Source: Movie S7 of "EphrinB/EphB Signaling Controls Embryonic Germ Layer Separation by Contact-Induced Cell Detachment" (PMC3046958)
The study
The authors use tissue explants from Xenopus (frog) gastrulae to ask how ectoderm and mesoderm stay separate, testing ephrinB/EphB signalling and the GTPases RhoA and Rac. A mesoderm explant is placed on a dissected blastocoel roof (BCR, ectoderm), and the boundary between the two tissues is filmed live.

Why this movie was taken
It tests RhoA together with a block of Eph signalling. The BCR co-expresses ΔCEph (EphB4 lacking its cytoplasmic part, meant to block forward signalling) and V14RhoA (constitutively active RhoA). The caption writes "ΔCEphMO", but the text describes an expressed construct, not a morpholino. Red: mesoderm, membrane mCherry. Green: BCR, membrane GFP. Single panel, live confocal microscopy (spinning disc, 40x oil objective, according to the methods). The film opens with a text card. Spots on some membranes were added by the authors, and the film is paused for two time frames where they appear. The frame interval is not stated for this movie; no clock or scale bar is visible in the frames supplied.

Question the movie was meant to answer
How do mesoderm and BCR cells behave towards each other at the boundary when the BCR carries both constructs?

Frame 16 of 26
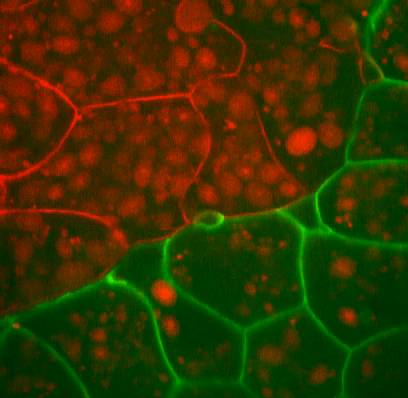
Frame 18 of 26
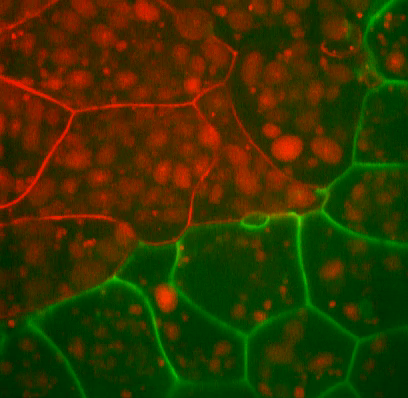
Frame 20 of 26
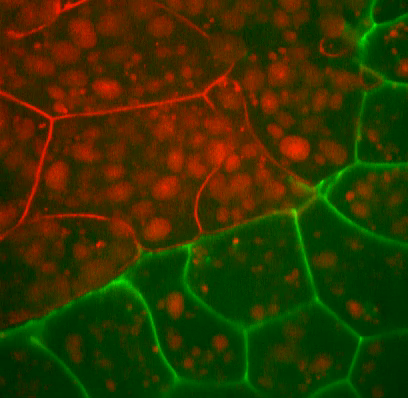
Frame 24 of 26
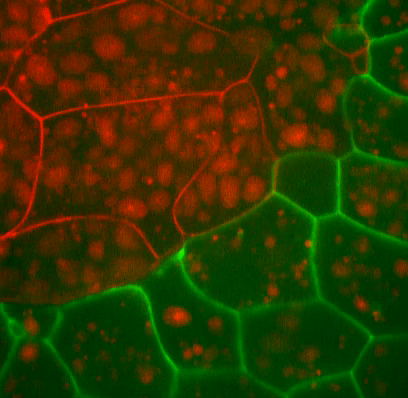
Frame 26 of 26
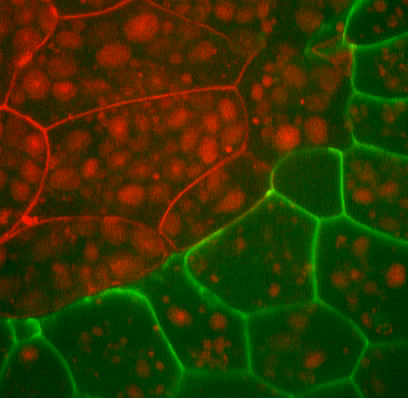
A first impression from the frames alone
A second roof protrusion, shaped as a pointed wedge, enters the mesoderm. Seen: diffuse GFP beside the roof margin extends toward the mesoderm from about frame 20. By frames 25-26 it is a pointed wedge with mCherry along its edges. The notes do not describe it. It differs from the rounded yolk-free compartment forming nearer the central cell. Inference: roof cells with locked-active RhoA may still send sheet-like processes between mesoderm cells, which is unexpected if active RhoA only stiffens and rounds cells. A sloping roof edge entering the focal plane could look the same.

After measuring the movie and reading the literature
Roof membrane overlaps a mesoderm process at boundary
Late in the film one pointed patch of roof-cell membrane appears over the mesoderm, but its red outline belongs mostly to a mesoderm process that was already there, and one optical plane cannot show whether the roof patch grew or came into view.

What cannot be tested comes first: this is one event in one optical plane, with no depth data and no RhoA-only or Eph-block-only film. An effect of RhoA on roof protrusion cannot be judged from it.

The film shows mesoderm (red membranes) against a blastocoel roof (green membranes) carrying an Eph block plus active RhoA. The first reader saw a wedge-shaped roof protrusion enter the mesoderm in frames 20-26, edged with mCherry.

The green patch is real. Detached GFP covers no more than 292 pixels in frames 16-23, then 793, 1489 and 1015 in frames 24-26, reaching up to 59 pixels from the margin. By frame 26 it is a hollow pointed outline. Faint flecks were present from about frames 12-13.

The red edge is something else. A closed, yolk-free red loop lies there in frames 11-13 and from 16 onwards. In frame 13 a red strand joins it to mesoderm. Before the green arrived, its interior matched mesoderm. It is most likely a mesoderm process. Green and red outlines overlap without matching, so one apparent wedge is probably two structures, one per tissue. Against this, the frame 24 interior was nearer roof level, and the loop is not continuous through frames 14-15.

Did the roof process grow or did the section change? Two measured roof profiles enlarge strongly over these frames, and a GFP fleck appears inside the mesoderm; but another profile shrinks, another barely changes, and the roof margin stays sharp. In this assay roof lies behind the explant (Fig 1A). I favour an overlapping roof fold or process brought partly into view (55%) over active extension (33%).

Even if it grew, it would be a modest finding. By eye, roof flaps occur at the boundary in 4 of 5 other films, three of them without active GTPase, although GFP pushing between two mesoderm cells is clear only in the active-Rac film. A measured size comparison failed its own check. The paper says cells on both sides emit protrusions, marks one on the roof in the Rac rescue, and notes that the constructs were used at very low levels with mild phenotypes. Protrusion here is therefore not clearly unexpected. Fig 5E and Fig S6 score separation only. What is left as new is a single possible roof process in a RhoA-rescued roof. Z-stacks, a reporter of which cells express RhoA, and counts per boundary length would decide it.

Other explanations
(1) The roof actively extended a process between or beneath mesoderm cells in frames 20-26: about 33%. For: reach grows to 50-59 px and it ends as a closed outline; enlargement of roof profiles is not uniform. Against: GFP flecks were there before, shape changes wholly between frames, no depth data.
(2) A static sloping roof surface with focal drift alone: about 8%. For: diffuse GFP in frames 20-25. Against: sharp margin and hollow final outline.
(3) Debris, shed membrane or channel artefact: about 4%. For: isolated flecks. Against: continuity with the margin in frame 26 and different shapes in the two channels.
Within 1, a mesoderm membrane wrapped round a roof finger fits the green peak between two red ones in frame 26 and the frame 24 interior, but not the mesoderm-level interior in frames 13 and 17.

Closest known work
PMC3046958 (source, opened) is nearest: same assay, roof protrusions in wild type and in the V12Rac rescue. Left as new: a roof process, one example, in a V14RhoA+ΔCEph roof.
PMC7815211 (2021, opened passages): ectoderm cells mostly bleb but form some protrusions that crawl under adjacent cells, typically inwards. Same: ectoderm makes thin overlapping processes. Differs: cells on substrate, no mesoderm boundary.
PMC5537356 (2017, opened passages): constitutively active RhoA in mesoderm raises stiffness and contact tension. Differs: boundary protrusions not treated in the passages read.
PMC4172438 (2014, searched inside for protrusion terms; only reference-list hits).

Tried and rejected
A cross-movie flap size measure failed its check: the overlay shows it marking whole roof cells and the authors' arrows as flaps, and it found no roof cells in many frames of S3 and S4. Its numbers are not used, so my earlier 'as large or larger' claim for S3 is withdrawn. The first haze measure used too low a threshold (reach up to 101 px) and was replaced by a check. Interior green levels in frames 24-26 gave no clear tissue assignment. Automatic loop detection fails when the red loop is open, so continuity is by eye.

